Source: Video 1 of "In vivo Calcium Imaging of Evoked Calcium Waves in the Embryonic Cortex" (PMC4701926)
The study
The authors developed a way to image calcium by two-photon microscopy in the cortex of live E13-E15 mouse embryos still connected to the anaesthetised mother by the umbilical cord. They use a strong local laser pulse as a stimulus and test drugs acting on calcium signalling.

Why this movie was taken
It is the example recording of the laser stimulation experiment, apparently without a test drug (the file has no descriptive caption). Cells were loaded with the calcium dye Fluo-4AM, injected into the lateral ventricle; it brightens when calcium rises. The authors identify the loaded cells as mainly young neurons of the cortical plate. Colours appear to code fluorescence intensity. Single view, about 1.2 frames per second; the printed clock runs from 0.0 to 79.2 s. By the general protocol, five baseline frames precede a 3 s, 800 nm pulse at full power on a spot 20-30 µm wide; its position and exact time in this file are not given. Scale bar probably 100 µm, as in the matching figure.

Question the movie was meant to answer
Does Fluo-4 fluorescence in the cortex change after local laser stimulation, and if so, where and when?

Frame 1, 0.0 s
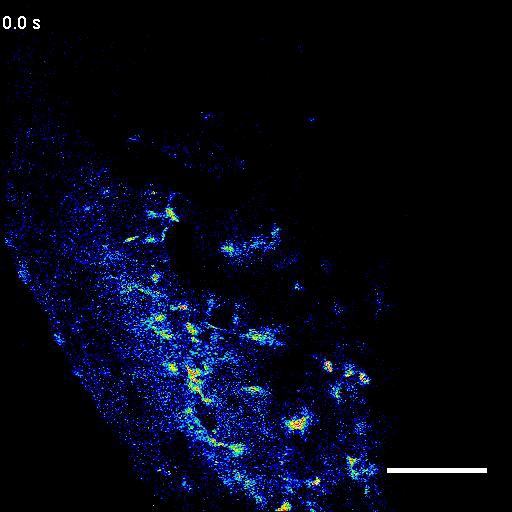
The embryonic cortex here is a living wall of tissue, still supplied with oxygen and nutrients by the mother through the umbilical cord. Its Fluo-4-loaded cells are, by the authors' identification, mainly young neurons of the cortical plate, which have finished or are finishing migration and are starting to grow processes. Such cells normally hold cytosolic calcium very low by pumping it out of the cell and into the endoplasmic reticulum, so opening either membrane channels or store channels can raise it steeply. In other developing cortex, calcium signals can also pass between cells through gap junctions or released ATP. The laser pulse will test whether a local insult raises calcium, and whether the rise stays at the target or recruits neighbours.

At present the tissue looks like an unstimulated baseline. Scattered cell bodies and a few thin processes stand out from a weak, diffuse haze that ends along a smooth tissue border, and no focus or front of high calcium is evident. The brighter cells may hold more dye or more calcium, which one frame cannot separate. The dark gaps are probably poorly loaded tissue or vessels. Only changes within the same cells will report signalling.

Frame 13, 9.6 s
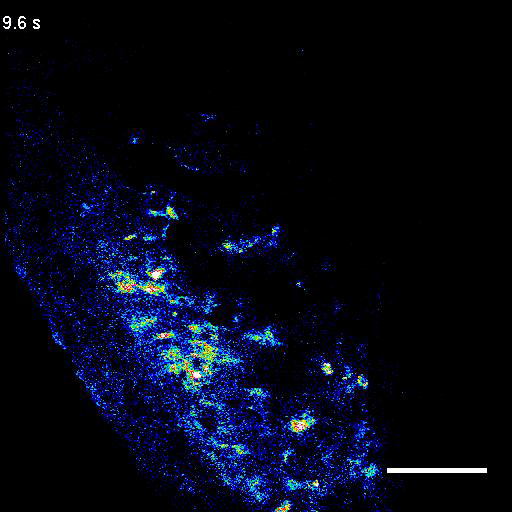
A local insult has probably just struck the cortex between two sets of cells, and calcium is rising in the cells around it. The young neurons stay near baseline through 7.2 s. By 8.0 s, several loaded cells in an area about 40 µm across have abruptly lost most of their Fluo-4 signal, and most are still dim at 9.6 s. Earlier frames show no comparable loss and the tissue as a whole does not jump, so this is probably the laser target, where dye was bleached or cells were broken open. A 3 s pulse cannot fit into one 0.8 s step, so the clock probably leaves it out.

Also at 8.0 s, two neighbouring cells just outside this area brighten sharply, and by 9.6 s they and an adjacent cell are near or at saturation. A second group on the opposite side, farther along the cell band, follows by 8.8-9.6 s as a ring around a centre that was already dark, perhaps a vessel or unloaded tissue. The two groups lie about 100 µm apart but only some 35-65 µm from the middle of the probable target, so they are best read as two sides of one response. The cells are probably admitting calcium through injured membrane, releasing it from the endoplasmic reticulum, or both. Distant cells show no rise, so this is not a tissue-wide gain in brightness.

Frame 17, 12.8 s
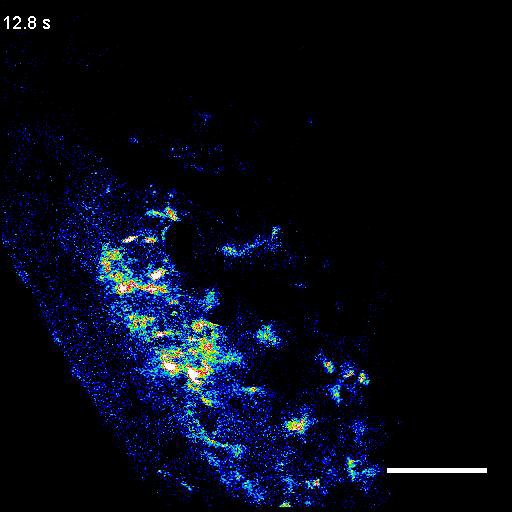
The calcium rise is now spreading outward on both sides of the probable target, with both groups recruiting cells at their margins while the first responders stay high. Beside the first group, cells that were weak at 9.6 s brighten from about 11.2 s and form a clear arc by 12.8 s, and two small profiles farther along also climb. In the second group, a cell flanking the ring rises stepwise to saturation. The cells that lost their signal between the groups stay dim, although the haze around them partly returns, and distant cells show no sustained rise.

The newly recruited arc and profiles lie some 80-85 µm from the middle of the probable target and rise about 3-5 s after the nearest cells, so the front moves at roughly 10 µm/s. In skin and cochlea, waves set off by laser damage start at about 10-25 µm/s and depend on released ATP with release from internal stores (PMC10899329); waves in cultured astrocytes run at about 23 µm/s near their source, through gap junctions, and 9 µm/s farther out, through ATP (PMC5640625). The speed here fits either route. The lasting elevation suggests that continued entry or store release outweighs pumping, but saturation hides the true peaks.

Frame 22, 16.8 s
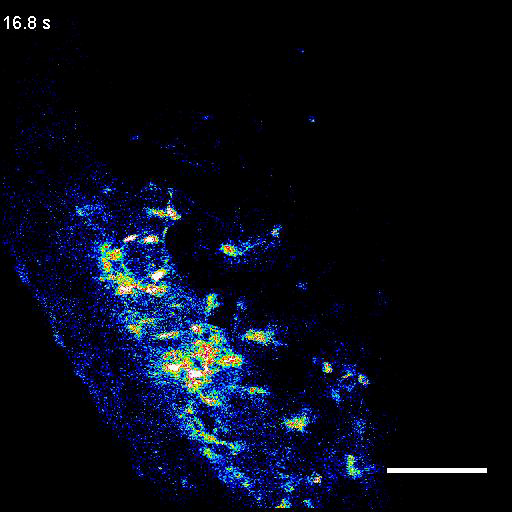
The calcium response is still expanding as a front, and the cells behind it stay high. The first responders of both groups remain near saturation and the second group as a whole still gains, so entry or store release balances or outpaces pumping into the endoplasmic reticulum and out of the cell. No recovery has begun, although clipping could hide a partial one.

The clearest gains are now about 80-105 µm from the probable target, in several directions: a small cell beside the first group's arc and a branched cell just beyond it climb over several seconds and partly saturate by 16.8 s, a cell bordering the second group brightens, and the cell across the dark gap is clearly starting to. Along the band and on the far side of the first group, cells some 130-145 µm out show the first modest gains. Recruitment in order of distance suits a diffusing or relayed messenger better than staggered responses to one shared insult. More distant cells are still at baseline, which may only mean that the front has not reached them.

The cell flanking the second group brightens, fades and brightens again as nearby cells change shape in step, so tissue motion through focus explains this better than calcium oscillation.

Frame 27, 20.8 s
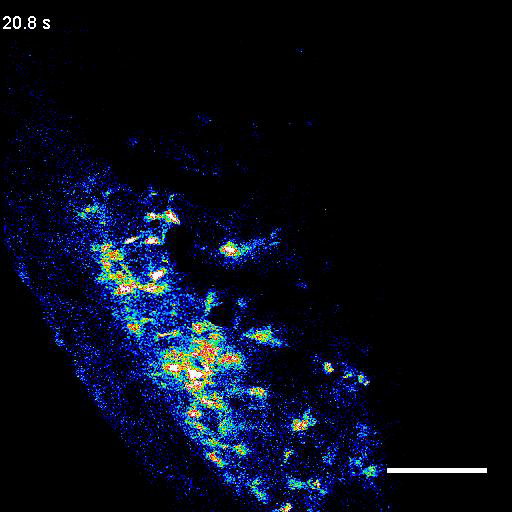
The calcium front is still travelling outward, past the two groups, while the cells behind it hold or gain slightly. The cell across the dark gap, which was only starting to rise, now clearly joins: its soma climbs to saturation within about 3 s and stays high. Along the band, cells just beyond the second group also rise, most clearly one beside a dark, poorly loaded space, and so does a cell farther on, about 145 µm from the probable target. On the far side of the first group, weakly loaded cells about 130 µm out brighten too. These gains persist as the tissue moves in and out of focus, so motion alone does not explain them.

The cell across the gap lies about 95 µm from the middle of the probable target and is half-risen roughly 9 s after the nearest cells, much as cells at that distance on the tissue side are. An empty-looking gap that scarcely delays the wave is what released ATP would predict. However, a faint thin process begins to show along the edge of the gap, running from near the branched cell toward this one, so contact through processes remains possible.

The first responders remain bright or clipped. Probably calcium entry or store release persists, or injured cells cannot pump it out.

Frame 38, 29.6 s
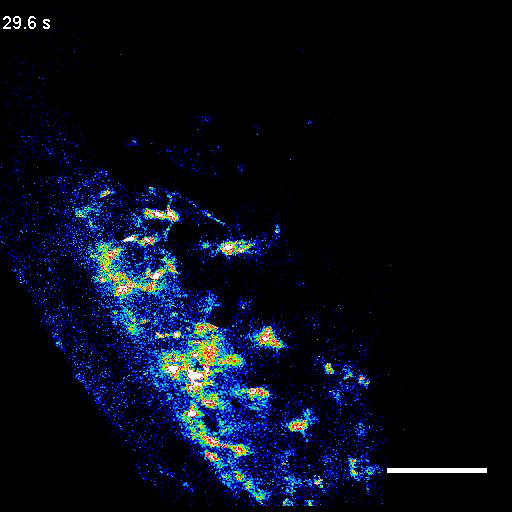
The calcium response reaches its greatest extent and brightness in this interval, at about 25 s. The front continues along the band beyond the second group: cells and a linking process some 130-150 µm from the probable target are half-risen by about 22-23 s, and cells about 175-195 µm out by about 25 s. Two cells deeper in the tissue, 100-120 µm out, join at about 22 s. Arrival still follows distance, at roughly 9 µm/s overall, and the band shows no clear slowing. In skin, waves evoked by laser damage slow and stop within about 70 µm (PMC10899329), so relay from cell to cell or continued release of messenger is probable here. The farthest cells rise less than the near ones, though dye loading may contribute.

Behind the front, the second group's core stays near saturation about 20 s after its rise, and the first group is still high but is dimming slightly by 29.6 s. Calcium entry or store release therefore still nearly keeps up with pumping; store-operated entry, which refills emptied endoplasmic reticulum in many cells, could contribute. These somata remain bright and discrete, so most have probably not ruptured badly enough to lose their dye.

The thin process beside the dark gap becomes clearer, through calcium or a focus shift.

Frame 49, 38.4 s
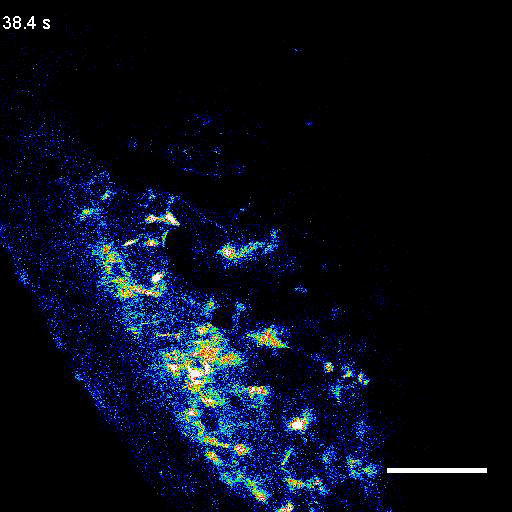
The first group has begun to recover while the outermost cells are still responding. Signal in the first group falls steadily from about 30 s and by 38.4 s has lost roughly a quarter to a third of its rise in the outer arc and the cell at its inner end; the cell across the dark gap softens as well. The fall runs through several positions of the tissue, so it is not just a focus shift in the last step: pumping now probably outpaces calcium entry or release there. The second group hardly falls, and several of its core cells remain clipped about 30 s after their rise.

Farther out, a cell toward the inner side of the tissue, about 115 µm from the second group's core and 170 µm from the probable target, is only now climbing. It was already bright before the stimulus, fluctuates at first, then stays brighter from about 35 s and is partly saturated by 38.4 s across different tissue positions, so movement alone is unlikely. Other cells at a similar distance along the band rose about 10 s earlier, so a simple front does not explain its delay; it may lie at the end of a longer relay or need more messenger to reach threshold. The farthest cells along the band also stay above baseline and look brightest at the end, though motion makes them flicker.

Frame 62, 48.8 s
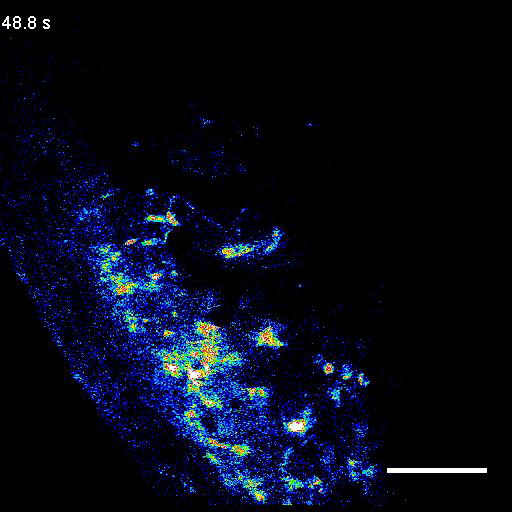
Recovery has spread through most of the response, unevenly. The first group continues to fade and its outer arc has lost more than half of its rise by 48.8 s; the small profiles beside the dark gap and the cell across it fade by similar or larger shares. They fade at different tissue positions, while unresponsive distant cells keep their brightness, so calcium is probably falling as pumps outpace entry or release and bleaching explains little. The sharper drop in the arc at 48.8 s is less secure, because nearby processes vanish in the same step, suggesting a focus shift.

The second group has also started down: its clipped area shrinks by about a quarter and its mean signal by about a fifth of the rise, although several cells around the dark centre stay clipped about 40 s after their rise. Their pumps may be held back by continued entry, possibly through injured membrane near the probable target. The late-responding inner cell remains saturated, at an earlier phase of its own response.

I see no clear new recruitment. The cells farther along the band fall from their level at 38.4 s but stay above baseline, so they too are probably recovering, with movement adding flicker. Cells near the probable target stay raised longest and most far cells recover after shorter responses, as if the drive to calcium entry persists where the injury is.

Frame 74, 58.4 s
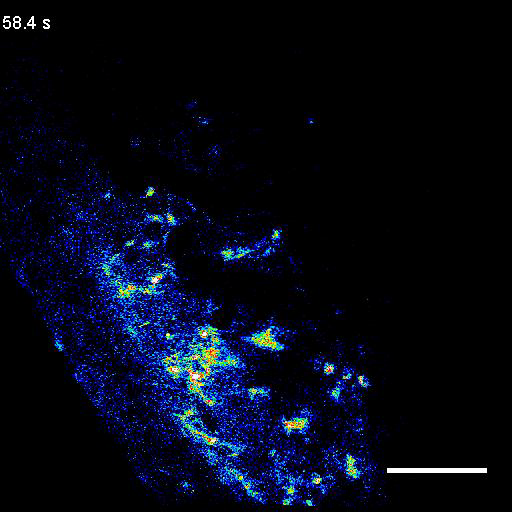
Recovery now includes the core. Around the second group's dark centre, mean signal has fallen to about half of its rise and the clipped area has shrunk by roughly a third since 48.8 s, so pumping into the endoplasmic reticulum and out of the cell probably now exceeds entry or release there too, although several cells are still clipped almost 50 s after they rose. The cell across the dark gap and the outer limb of the first group's arc fade to near baseline. A small cell at the arc's inner end stays partly clipped from about 50 s, so recovery is not uniform; continued entry or weak clearance could hold it up. Its return to clipping also supports a focus shift in the 48.8 s dip.

The late-responding inner cell stays saturated until about 57 s, then drops in one step as its outline changes, so its recovery is not established. A cell some 70 µm beyond it fluctuates with its shape and shows no net rise, so spread that far is not supported.

A small profile beyond the branched cell, on the outer side of the first group, brightens from about 56 s and is still bright at 58.4 s. It could be a late responder, perhaps a process or a migrating cell, but a slow focus drift is equally plausible.

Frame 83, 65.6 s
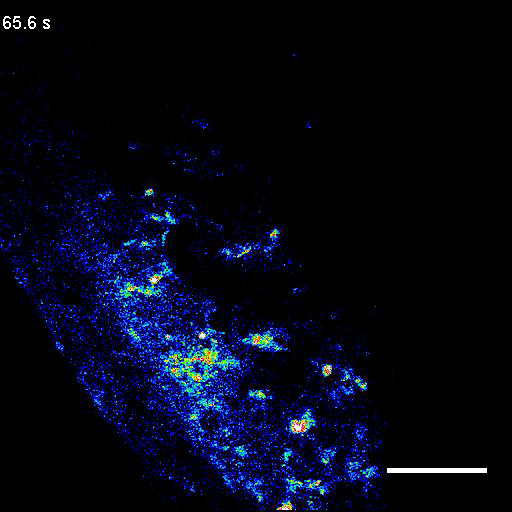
The core of the response keeps clearing calcium, later than its margins. Around the second group's dark centre, the brightest patches lose most of their clipping after about 62 s and are duller at 65.6 s, when roughly a third of the group's rise remains. The fall that was visible at 58.4 s therefore continues, and because the core is already dimmer at 63.2 s, when cell outlines largely match those at 58.4 s, movement alone is unlikely. Pumps are probably gaining on entry or release, though bleaching may add slightly. The cell across the dark gap and the outer limb of the first group's arc are back near baseline, about 50 s after they rose.

Calcium stays high in some cells: the small cell at the first arc's inner end remains partly clipped, as does one at the edge of the second group that faces the probable target. These cells border that target, so lasting membrane injury could be feeding calcium into them. The late-responding inner cell saturates again by 59.2 s and is clipped at 65.6 s, so its earlier drop was probably movement through focus, not recovery.

The more distant cell again dims as its outline changes, so its response remains unproven. The linking process beyond the second group disappears in the last step, also probably through a focus shift.

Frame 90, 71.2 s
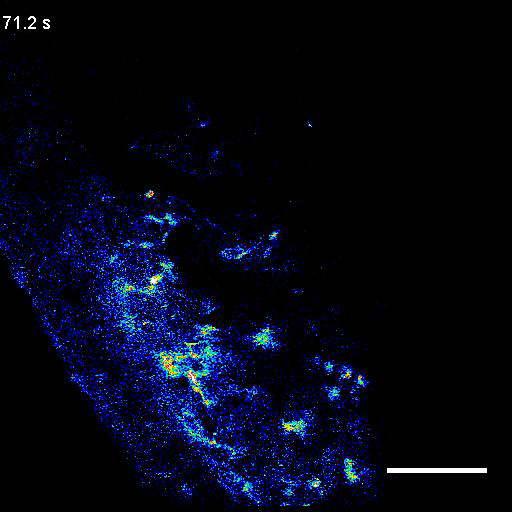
Calcium clearance is probably reaching the deep late responder. It is clipped until about 67 s, is mostly below clipping when the tissue returns to a similar position at 69.6 s, and is dimmer still at 71.2 s, though part of that last drop comes with a shift in position. Pumping into the endoplasmic reticulum and out of the cell may now exceed entry or release there, about 35 s after its rise, with bleaching a possible contributor.

The second group's core falls only slightly at matched positions. The linking process reappears at 68.8 and 71.2 s, confirming that it had moved out of focus, and a clipped cell adjoins it at 71.2 s. The core's earlier loss of clipping therefore does not mean that every cell there is recovering. The small cell at the first arc's inner end also stays mostly clipped, perhaps through persistent entry or weak clearance.

The tissue repeatedly shifts between similar positions, probably from maternal breathing or embryonic pulsation. I see no convincing new recruitment.

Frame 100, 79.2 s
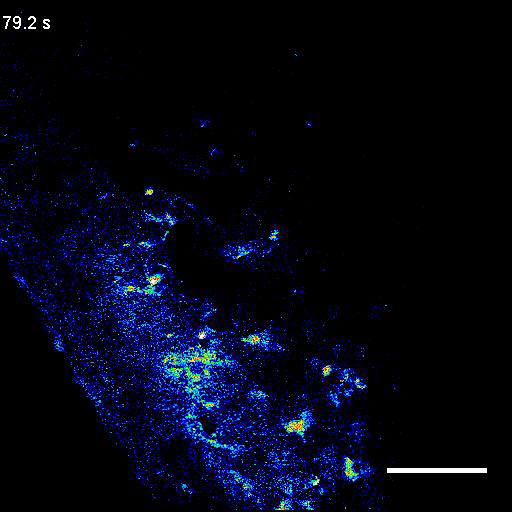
The core is still slowly clearing calcium as the recording ends, about 70 s after the response began, but parts of it have not returned to baseline. Around the second group's dark centre, the cells and their linking process lose nearly all their remaining clipping, and about a sixth to a fifth of the group's rise is left. The process is clipped at 72.8 s but not at 77.6 s, when nearby outlines are similar, so pumping probably exceeds entry or release, although bleaching or a slow focus drift could contribute.

Some cells lag. The small cell at the first arc's inner end clips again, and one at the edge of the second group facing the probable target is clipped at 79.2 s, perhaps through persistent entry or poor clearance. The late-responding inner cell flickers with the tissue's motion but averages its pre-stimulus level, so its recovery is now fairly secure. The cell across the gap is at or slightly below its starting level. The cells that lost their signal at the probable target have not reappeared, which fits bleached or lost dye better than a passing focus shift.

Overall, the movie supports a local insult followed by a calcium wave that travels at roughly 9 µm/s, reaches nearly 200 µm along the band, and recovers last near its source. It cannot separate ATP, gap-junction relay and direct injury.

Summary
Young cortical neurons normally keep cytosolic calcium low by pumping it out of the cell and into the endoplasmic reticulum. Here that balance was overturned around one small site. Between 7.2 and 8.0 s, loaded cells in an area about 40 µm across abruptly lost most of their Fluo-4 signal, probably where the laser struck. Cells on both sides rose at 8.0-9.6 s, forming two groups about 100 µm apart, and the rise then travelled outward at roughly 9 µm/s (fitted range 7-11): about 85 µm by 12-13 s, about 100 µm by 17-18 s, including a cell across a dark gap, and nearly 200 µm along the band by about 25 s, when total signal peaked. The first group faded from about 30 s and was half-recovered in most cells by 40-44 s; the second group, nearer to saturation, declined from about 40-45 s and was half-recovered at about 58-62 s. By 79.2 s the outer cells were at or below baseline, with some elevation left in the second group and a few small cells. An inner cell about 170 µm away was bright from the start, rose modestly at about 35 s and returned to its starting level.

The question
Yes: fluorescence changes strongly, locally and largely reversibly. It falls at once in the probable target, rises around it within the first frame or two after the probable pulse, and then rises outward in order of distance. Cells beyond about 200 µm show little or no sustained change.

The movie supports, but does not prove, that the laser caused this. The sudden, lasting signal loss and the ring of early responders around it fit a pulse at that site, but the target and pulse are unmarked, the clock probably leaves out the 3 s pulse, and there is no unstimulated control. Clipping hides peaks, and motion blurs single-cell times. Unresponsive distant cells mostly keep their brightness, so bleaching by imaging explains little of the decline.

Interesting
1. The two groups are probably two sides of one wave around a bleached or injured centre. I am fairly confident of the geometry, because arrival time follows distance from that area closely, but less sure of the mechanism. About 9 µm/s matches the ATP-driven outer part of astrocyte waves in culture (9.3 µm/s, PMC5640625) and is near the 10-15 µm/s initial speed of damage waves in cochlea (PMC10899329). Blocking ATP receptors, gap junctions or store release would separate the routes.

2. The response lasts longest near its source: about 45 s between half-rise and half-fall within 70 µm, about 32 s at 70-110 µm and about 22 s beyond. Astrocyte waves show a similar persistent inner and transient outer zone, the former needing external calcium (PMC5640625). Injured membrane or a longer-lasting messenger near the target could do the same here. Moderate confidence, because clipping stretches the near responses; removing external calcium and imaging with more headroom would test it.

3. A few small cells bordering the target stay partly clipped at 79.2 s, and a small profile beyond the branched cell brightens only from about 56 s. They may be injured, clear calcium poorly or be another cell type; in related work on embryonic cortex, Fluo-4AM was taken up preferentially by marginal-zone cells, many Reelin-positive (PMC6207746). Focus drift could explain the late profile. Low to moderate confidence; a death dye, cell-type markers and motion-corrected volumes would decide.

